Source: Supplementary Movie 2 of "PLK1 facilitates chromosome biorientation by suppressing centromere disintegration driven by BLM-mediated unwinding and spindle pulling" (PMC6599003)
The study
The authors use drugs, gene knockdown and microscopy in human cells to ask what PLK1 activity does for centromeres and chromosome alignment during mitosis.

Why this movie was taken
It belongs to an experiment on cells that built their metaphase with active PLK1. RPE1 cells (human, hTERT-immortalised) stably expressing GFP-tagged PLK1 were synchronised at G1/S, released, and held at metaphase with ProTAME, an APC/C inhibitor. The PLK1 inhibitor BI2536 was then added and filming began immediately. The text cites Movies 2 and 3 together, so it is unsure whether this one shows a BI2536-treated cell or a ProTAME-only comparison. Green is GFP-PLK1, which in early mitosis is mainly at centrosomes and kinetochores; red is DNA, presumably the live dye SiR-DNA. Single panel; the methods describe in-focus planes taken from stacks of eight planes 0.8 µm apart. There are 18 frames; the printed clock runs from 00:00 to 02:50, units not stated (probably h:min). No scale bar.

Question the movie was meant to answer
What happens over time to the chromosomes and to GFP-PLK1 in a metaphase-arrested cell when PLK1 activity is tested at this stage?

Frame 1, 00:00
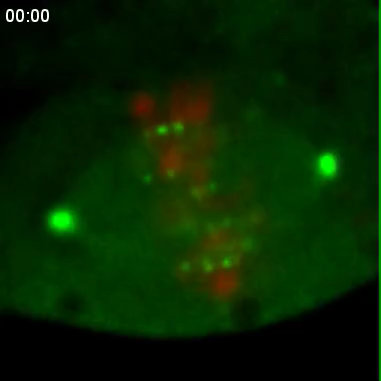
This human cell is held in metaphase with a bipolar spindle, the machine that pulls sister chromatids apart. GFP-PLK1 is concentrated in two intense foci, the centrosomes at opposite poles, and in small dots among the chromosomes, most likely kinetochores. Some dots form pairs roughly along the pole-to-pole axis, as expected if sister kinetochores are bi-oriented and under tension. A weak haze between the poles probably marks PLK1 on the spindle, above a diffuse cytoplasmic pool.

The DNA forms a loose, patchy band across the spindle's middle, with one clump slightly poleward at its edge. The patchiness may partly reflect a thin focal plane, so I would not call that clump misaligned.

From other work, PLK1 docks on phosphorylated partners through its polo-box domain, matures centrosomes and helps stabilise kinetochore–microtubule attachments. ProTAME blocks APC/C, so securin and cyclin B should persist and cohesin stay uncleaved while microtubules keep pulling. The experiment asks whether an aligned plate still needs PLK1 activity to withstand that pull. GFP reports where PLK1 is, not whether it is active, and we don't know whether this cell received BI2536. Prolonged arrest can itself cause cohesion fatigue, so later scattering would not alone implicate PLK1.

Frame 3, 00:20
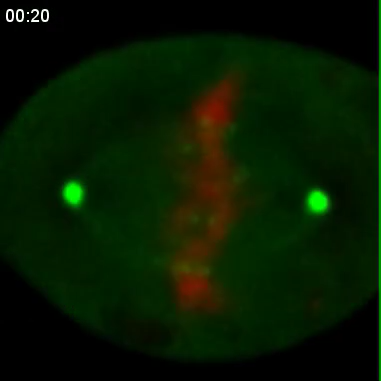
Over this interval, probably 20 minutes, the spindle keeps its chromosomes aligned. The DNA is still broad and patchy at 00:10, then forms a narrower, more continuous plate by 00:20. The clump beside it is no longer separate, so either its chromosomes joined the plate or it left the focal plane. No chromosome scatters toward a pole, so cohesion and attachments appear to be withstanding microtubule pull so far.

The spindle turns by about 14° within the cell while the plate stays roughly perpendicular to it, and the poles end about a tenth closer together, half of that by 00:10. That could mean weaker outward sliding or greater inward force. A tilted spindle would also look shorter, but a tilt of some 25° would be needed and both centrosomes stay crisp.

GFP-PLK1 remains intense at both centrosomes while the kinetochore dots fade. Most of the loss comes early: by 00:10 the brightest dots stand out about half as strongly, although the cytoplasmic pool has brightened, and by 00:20 both are dimmer. PLK1 may be leaving kinetochores, as stable attachment or loss of PLK1-generated docking sites could cause. Simple bleaching cannot explain the first step, but the dots also look blurrier at 00:10, so focus may contribute.

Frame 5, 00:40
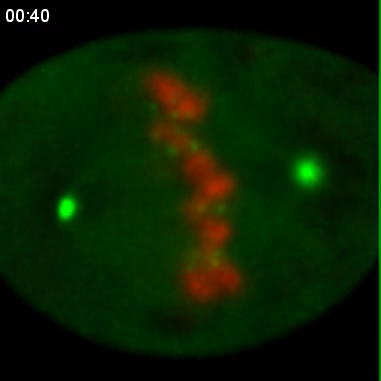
The spindle still holds its chromosomes in a single plate after about 40 minutes. At 00:30 the plate is broader and broken, with DNA at one end reaching a little poleward, but by 00:40 the chromosomes lie in a narrow, lumpy row. This brief widening may be chromosomes shifting about the equator or another slice through the plate, and it does not progress to scattering.

Pole separation stays almost constant, so the earlier shortening has not continued and inward and outward spindle forces look roughly balanced. The spindle reverses its turn and swings back by about 10°. The plate turns back too, as expected if kinetochore microtubules still link the two. One centrosome's GFP-PLK1 softens by 00:40, more likely from tilt out of focus than PLK1 loss.

Weak GFP-PLK1 dots persist, several paired along the spindle axis, consistent with sister kinetochores still joined and bi-oriented. They stand out somewhat more than at 00:20, though well short of 00:00, which weakens my suggestion of ongoing PLK1 loss from kinetochores. If BI2536 is present, alignment has so far survived it.

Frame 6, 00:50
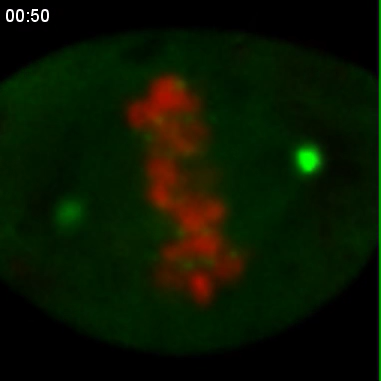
The spindle still holds its chromosomes around the equator, but the plate has loosened. The narrow row seen at 00:40 is now a wider, uneven band, with a clump at one end and a middle group displaced partway toward the dimmer centrosome. None has reached a pole. Individual chromosomes may be oscillating more widely or beginning to lose tight alignment, as weakened attachments or early cohesion fatigue could allow. A similar widening at 00:30 reversed, though, so this isn't yet scattering.

The two centrosomes swap sharpness: the one that had softened is crisp again, while its partner is dim and blurred. This supports a spindle tilting through the focal plane, which would also present a different slice of the plate, and argues against PLK1 loss from one pole. In-plane pole separation is almost unchanged.

Kinetochore GFP-PLK1 dots are faint, but several near one end of the plate still lie side by side along the spindle axis. These are probably sister kinetochores that remain joined and bi-oriented, so cohesion fatigue is the weaker explanation for the loosening. The cytoplasmic pool dims about as much as the dots, which points to focus more than to PLK1 leaving kinetochores.

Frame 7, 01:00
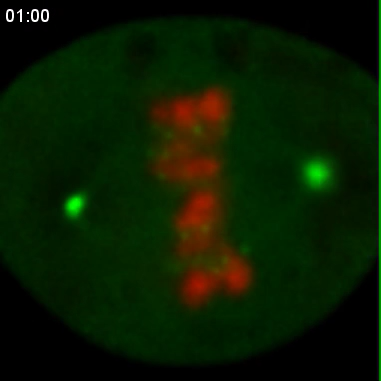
The spindle still holds its chromosomes at the equator, but the plate has not tightened: its band of DNA is about as wide as at 00:50. What has reversed is the displacement. The middle chromosomes that had shifted toward one pole are back near the midline, through either restoring forces on attached chromosomes or a change of focal plane. This weakens my hint of early alignment loss. The plate is lumpy and gapped, and a two-lobed clump at one end reaches slightly toward one pole, but no chromosome has left the equatorial region.

Between the DNA clumps, faint GFP-PLK1 dots still appear paired along the spindle axis. If these are sister kinetochores, at least some chromosomes remain bi-oriented, with opposing pull still resisted by cohesion. The cytoplasmic pool is slightly brighter than before, so steady bleaching explains little here.

The dim centrosome is bright and crisp again while its partner softens, further supporting tilt over PLK1 loss. Pole separation is unchanged, and the spindle turns about 5° with the plate following, so the two remain mechanically coupled after probably an hour.

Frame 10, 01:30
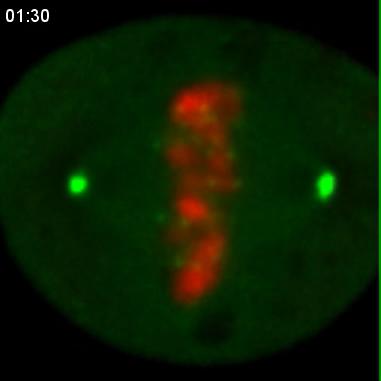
The spindle still keeps its chromosomes at the equator after probably 90 minutes, so loss of alignment has not begun. By 01:10 the broad band of 01:00 has gathered into a narrower, more continuous row. Meanwhile the spindle rocks within the cell, first turning back by about 5°, then swinging the other way by roughly 16° by 01:20 and settling slightly. The plate re-orients with it, so chromosomes and poles remain coupled; cortical dynein pulling on astral microtubules could drive such rocking.

From 01:20 both centrosomes are sharp together, placing the spindle nearly in the focal plane with undiminished GFP-PLK1 at each pole. Yet pole separation rises only by 2–3%, so tilt is now a weaker explanation for the early one-tenth shortening, which was probably mostly real.

By 01:30 one half of the plate is looser, with DNA in two files across a gap, and a few GFP-PLK1 dots sit just beyond its faces. These may be kinetochores pulled poleward on oscillating chromosomes or stretched sisters, but similar dots appeared earlier, and I can't call this cohesion fatigue.

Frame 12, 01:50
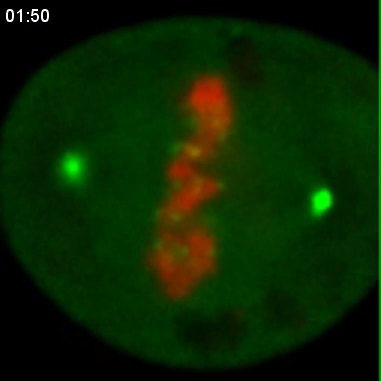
The spindle keeps its chromosomes at the equator after probably 110 minutes, and the loosening at 01:30 again fails to become scattering. At 01:40 the DNA is still broad and gapped. By 01:50 its middle has gathered into a thin, zigzag row, while a wider cluster remains at one end. Chromosomes may be oscillating about the equator under balanced pulls, although a different slice through the plate could contribute.

The spindle barely turns until 01:40, then swings about 8°, and the plate follows by a similar angle, so the two still move as a unit. Pole separation changes by only 1–2%. First one centrosome and then the other softens, which fits renewed tilting rather than PLK1 loss.

GFP-PLK1 dots persist within and beside the DNA, including two neighbours roughly along the spindle axis that could be sister kinetochores. The outlying dots of 01:30 are no longer obvious, giving no support for progressive sister separation. The cytoplasmic pool brightens by 01:50, so its earlier dimming was not simply bleaching.

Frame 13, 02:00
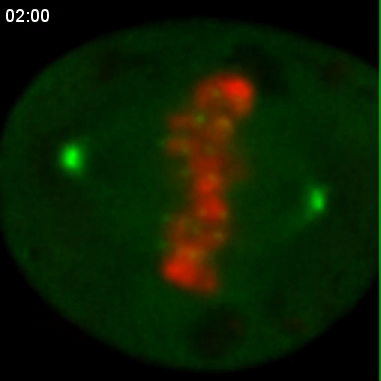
The spindle still keeps its chromosomes at the equator after probably two hours, and the zigzag middle of 01:50 has become a straighter, more continuous column. The middle chromosomes now lie nearer the dimmer centrosome, while two short DNA fingers extend toward the opposite pole. These may be individual chromosomes being drawn slightly poleward or trailing arms. One has a faint GFP-PLK1 dot near its poleward tip, favouring a kinetochore-led pull, but a new slice through the plate could also expose them. Neither finger has separated from the plate.

More GFP-PLK1 dots are visible within the DNA and along its faces, as expected if sister kinetochores face opposite poles, though I can't match pairs confidently. PLK1 therefore has not progressively left kinetochores.

Pole separation shrinks by only about 1%, and spindle and plate turn together by a few degrees, so they remain coupled. One centrosome dims and blurs within a single interval, again more likely tilt than PLK1 loss. If BI2536 is present, alignment still withstands it.

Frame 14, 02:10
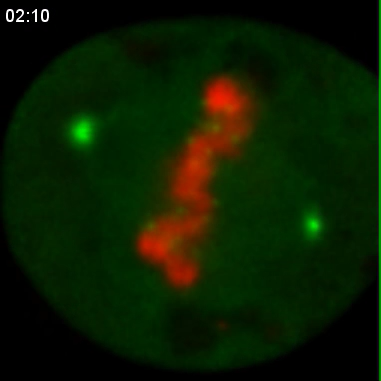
The spindle still keeps its chromosomes at the equator after probably 130 minutes, and the two DNA fingers of 02:00 are no longer visible. Either their chromosomes moved back or the slice changed; in neither case did they detach poleward. The DNA is now a narrower, more continuous ribbon that weaves across the equator. Its middle has shifted from the side nearer the dimmer pole to slightly past the midline, consistent with chromosomes oscillating under balanced pulls, though refocusing could mimic this. At one end the DNA forms a hook whose two lobes lie on opposite sides of the equator, both still joined to the plate.

The spindle makes one of its larger swings, about 12°, and the plate follows roughly, staying near perpendicular. Pole separation is unchanged, so the swing involves no detectable shortening or elongation.

Faint GFP-PLK1 dots line both faces of the ribbon, where opposing sister kinetochores would lie. They look fewer than at 02:00, within earlier fluctuations, while both centrosomes keep intense PLK1.

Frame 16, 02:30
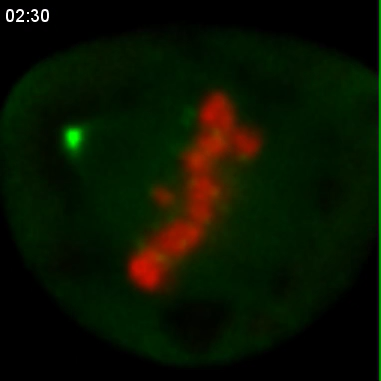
The spindle still holds most chromosomes at the equator after probably 150 minutes, but a few now sit off the plate. At 02:20 a small DNA piece lies off the middle, toward one pole. Two faint GFP-PLK1 dots beside it line up with the spindle axis, as sister kinetochores would, so it is probably a whole, still-joined chromosome displaced from the equator. By 02:30 a separate piece, about the size of a single chromosome or chromatid, lies on the other side, roughly a quarter of the way to the visible centrosome, while a lobe at the plate's end leans the opposite way. This piece may have lost balanced attachment, or be a sister pulled free by cohesion fatigue. I see a faint dot at its poleward edge but no clear partner, so I can't choose.

One centrosome has vanished by 02:30, although both were crisp at 02:20, and the cell outline and cytoplasmic signal changed too. A steep tilt or new focal slice explains this better than sudden PLK1 loss, and it could also have revealed the outlying DNA. At 02:20, faint GFP-PLK1 streaks fan from both poles, probably along spindle microtubules, and pole separation was nearly unchanged, so the spindle remained bipolar.

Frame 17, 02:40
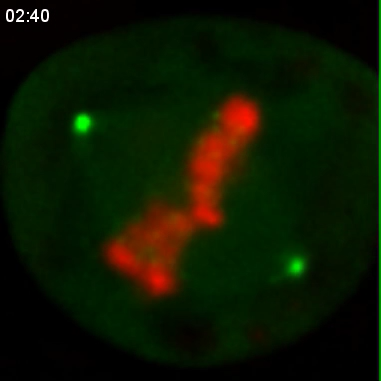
The spindle is clearly still bipolar after probably 160 minutes: the centrosome missing at 02:30 is back with strong GFP-PLK1, which supports a focus or tilt change over PLK1 loss. The spindle has meanwhile made its largest turn so far, about 17° since both poles were last visible at 02:20, and the plate has turned with it, staying centred between the poles and roughly perpendicular to their axis.

The chromosomes now differ along that plate. One half keeps a compact file and its leaning lobe has merged or passed out of view, while the other half has spread, to nearly twice that width at its far end, with dim, mottled DNA. There two lobes straddle the equator, each roughly a fifth of the way to its pole. Unbalanced pulls or early sister separation could widen it, but so could a ring-shaped plate cut obliquely. The isolated piece is no longer distinct; it may have rejoined or lie within the widened DNA, so 02:30 did not begin clear scattering.

Faint GFP-PLK1 dots persist within the widened half, though without assignable sister pairs.

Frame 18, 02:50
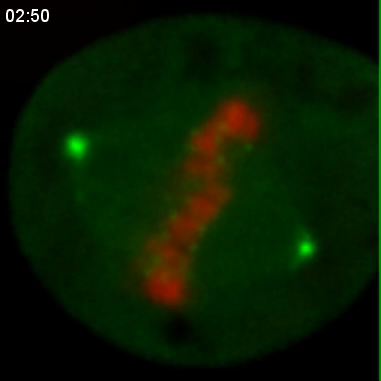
The spindle ends the movie, after probably 170 minutes, with its chromosomes aligned and no anaphase. The half-plate that had widened at 02:40 is again a narrow, slightly kinked ribbon, and the two lobes at its end have become one compact cluster on the equator. That reversal weakens my suggestion of early sister separation; chromosome oscillation or a changed slice fits better.

The spindle swings about 10° and the plate follows by the same angle, while pole separation falls only 2–3%, so the two stay coupled.

Faint GFP-PLK1 dots line both faces of the plate. Two lie opposite each other along the spindle axis, probably sister kinetochores still joined and bi-oriented. Both centrosomes also keep strong PLK1.

If this cell received BI2536, alignment built with active PLK1 outlasted its inhibition here. If it received only ProTAME, it shows that arrest alone did not scatter the chromosomes. The movie cannot tell us which.

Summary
Metaphase is a balance: kinetochore microtubules pull sister chromatids toward opposite poles while cohesin holds them together, and ProTAME prevents APC/C from ending it. This cell kept that balance for the whole movie, probably 170 minutes, without anaphase.

At 00:00 GFP-PLK1 marked both centrosomes and distinct, sometimes paired dots, probably kinetochores. By 00:10 the dots stood out about half as strongly, and by 00:20 the poles were about a tenth closer. Weaker dots, often still paired along the spindle axis, persisted to the end.

The plate loosened and tightened repeatedly (wider at 00:30, 00:50–01:00, 01:30–01:40 and 02:00, and in parts at 02:20 and 02:40; narrower at 00:40, 01:10, 01:50 and 02:50). A separate DNA piece at 02:30 was no longer distinct at 02:40. Chromosomes probably oscillated, although changing focal slices could produce some of this.

The spindle rocked back and forth until about 01:30, then turned mostly one way, for a net 35° or so, with the plate following. Centrosomal PLK1 stayed strong; its dimming, and one focus's disappearance at 02:30, reversed as tilt or refocusing would predict.

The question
The movie answers this partly. It shows clearly that this arrested cell kept its chromosomes near the equator, with no sustained scattering: compare 00:50, 01:50, 02:10 and 02:50. GFP-PLK1 stayed at both centrosomes and weakly at kinetochores, after an early drop.

The companion Movie 3 looks very different. There DNA leaves the plate from 00:50, lies near both poles by 01:10 and stays scattered, and a thin GFP-PLK1 thread stretches poleward from the plate. The authors describe "figure 8-like" misalignment and centromere threads when PLK1 is inactive (PMC6816413). Movie 3 therefore fits BI2536, and this movie is most likely the ProTAME-only comparison. That is an inference, because neither movie carries a treatment label. If it is right, arrest alone does not scatter chromosomes in this time, as expected from RPE1 cells arrested by a CENP-E inhibitor, which scattered about 360 minutes after nuclear envelope breakdown (PMC3149067). The contrast would then mean that an established plate still needs PLK1 activity. One cell per movie, thin planes and a GFP tag that reports location only cannot prove this.

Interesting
1. The spindle shortened by about a tenth by 00:20 and then held most of that shortening. It may have settled into a new force balance, through weaker outward sliding or stronger inward force. I am moderately sure, as both poles stayed crisp, but tilt could contribute. Measuring three-dimensional pole distance before and after BI2536 or solvent would test it.

2. Kinetochore GFP-PLK1 fell within ten minutes while the cytoplasmic pool brightened, so bleaching alone is unlikely. Kinetochores may have lost docking sites as attachments matured. PLK1 inhibition is a weaker explanation, since dots stay prominent at 00:50 in Movie 3. I am only moderately sure, given focus changes and saturated centrosomes. Unsaturated stacks with a kinetochore marker such as CENP-A, in both treatments, would test it.

3. The spindle rocked and turned while the plate followed, so coupling is well supported. Cortical dynein pulling on astral microtubules is my guess at the cause. Acute BI2536 raises cortical NuMA in metaphase RPE1 cells, and NuMA and dynein in HeLa cells (PMC6240335), so rocking could differ with treatment. Depleting LGN or NuMA, with and without BI2536, while tracking both poles in three dimensions, would test it.

